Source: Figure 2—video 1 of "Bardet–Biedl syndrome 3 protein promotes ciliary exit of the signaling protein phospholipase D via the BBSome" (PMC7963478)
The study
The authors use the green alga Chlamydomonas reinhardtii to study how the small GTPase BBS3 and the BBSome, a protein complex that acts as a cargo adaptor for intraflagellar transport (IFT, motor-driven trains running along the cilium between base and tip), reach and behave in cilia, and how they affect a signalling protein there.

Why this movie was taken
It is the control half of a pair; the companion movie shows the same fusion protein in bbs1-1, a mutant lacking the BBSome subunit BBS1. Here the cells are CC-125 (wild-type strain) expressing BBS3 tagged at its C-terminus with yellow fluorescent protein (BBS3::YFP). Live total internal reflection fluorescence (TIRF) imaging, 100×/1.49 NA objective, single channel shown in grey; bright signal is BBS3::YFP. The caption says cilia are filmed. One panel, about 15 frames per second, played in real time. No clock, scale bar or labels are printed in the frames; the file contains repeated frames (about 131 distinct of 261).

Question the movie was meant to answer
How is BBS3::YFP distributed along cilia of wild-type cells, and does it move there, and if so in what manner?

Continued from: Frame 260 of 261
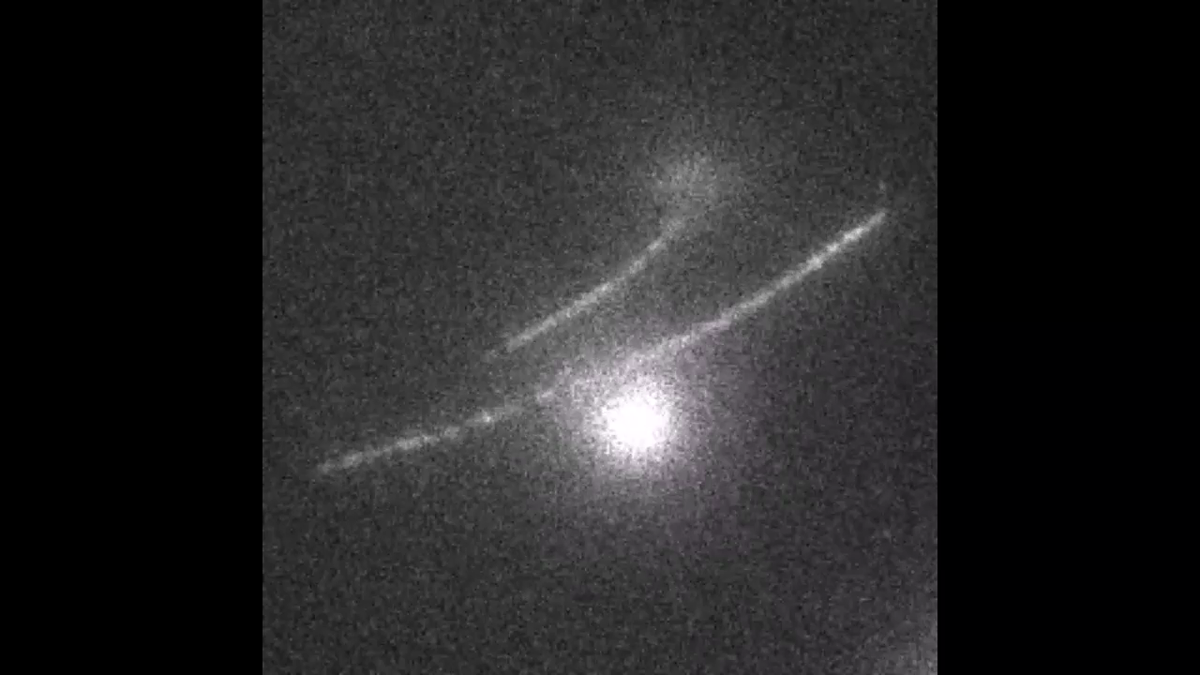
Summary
BBS3 is a small GTPase that, in other work, binds membrane in its GTP-bound form and can recruit the BBSome, which rides IFT trains. Here BBS3::YFP occupies nearly the whole visible length of three wild-type cilia from the start, as a continuous pool with brighter beads. The movie holds about 131 different images; at 15 per second they span about 9 s.

The axonemes hold their course throughout. The main bright and dim sites stay in place from beginning to end, and beads that seem to appear, pause or jump are mostly these sites flickering. One compact bead in the second cell's cilium flares for only 0.1–0.2 s (frames 158–161) without moving. No continuous outward or inward path links beads.

Ciliary signal falls steadily to about 35–50% of its start in all three cilia, while the background holds level, so bleaching is probably the main cause. Visible ends shift only as expected if tips lift and settle.

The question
BBS3::YFP lies along nearly the full visible cilium, with local concentrations at mostly fixed sites (frames 1, 36, 260). It shows no detectable processive movement: once the fixed pattern is discounted, the remaining flicker has no clear preference for base-to-tip or tip-to-base speeds of IFT. In the same study's movie of the BBSome subunit BBS5::YFP, trains appear plainly as long slanted paths in both directions. Trains adding about 20% to the local signal and passing every 1.2 s would have been detected here; weaker or rarer ones would not. Diffusion is therefore the best reading, though it is inferred from the absence of tracks and not measured. A review likewise describes *Chlamydomonas* BBS3 diffusing into cilia without IFT movement (PMC10356136), partly citing this group's 2021 work, so it may not be independent.

The bbs1-1 companion looks alike: a continuous, dimmer signal along both cilia with no IFT-like tracks. BBS3 thus probably enters and spreads without an intact BBSome. This is one movie of each kind.

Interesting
1. Bright and dim sites last the whole movie, and they are at least as stable in bbs1-1. Local contact with the glass, or BBS3 held at the membrane, could set them; holding by the BBSome is less likely because the mutant has them too. Confidence is moderate. Imaging a uniform membrane marker in the same cilia would separate these.

2. The ciliary pool halves within several seconds and shows no sustained recovery. If this is bleaching, unbleached BBS3 enters from the cell body too slowly to replace it on this time scale. Confidence is low to moderate. Bleaching one whole cilium, and separately a short segment, would measure entry and diffusion.

3. The long pair's body glow rises by about half before it saturates the display, while the second cell's body fades by about 16% under the same illumination (frames 1–260). The rise is therefore specific to that cell: settling of its body, or changing chlorophyll fluorescence, is more likely than BBS3 gathering at the bases, since the glow is brightest away from them. Confidence is moderate; untagged cells and spectral separation would test it.

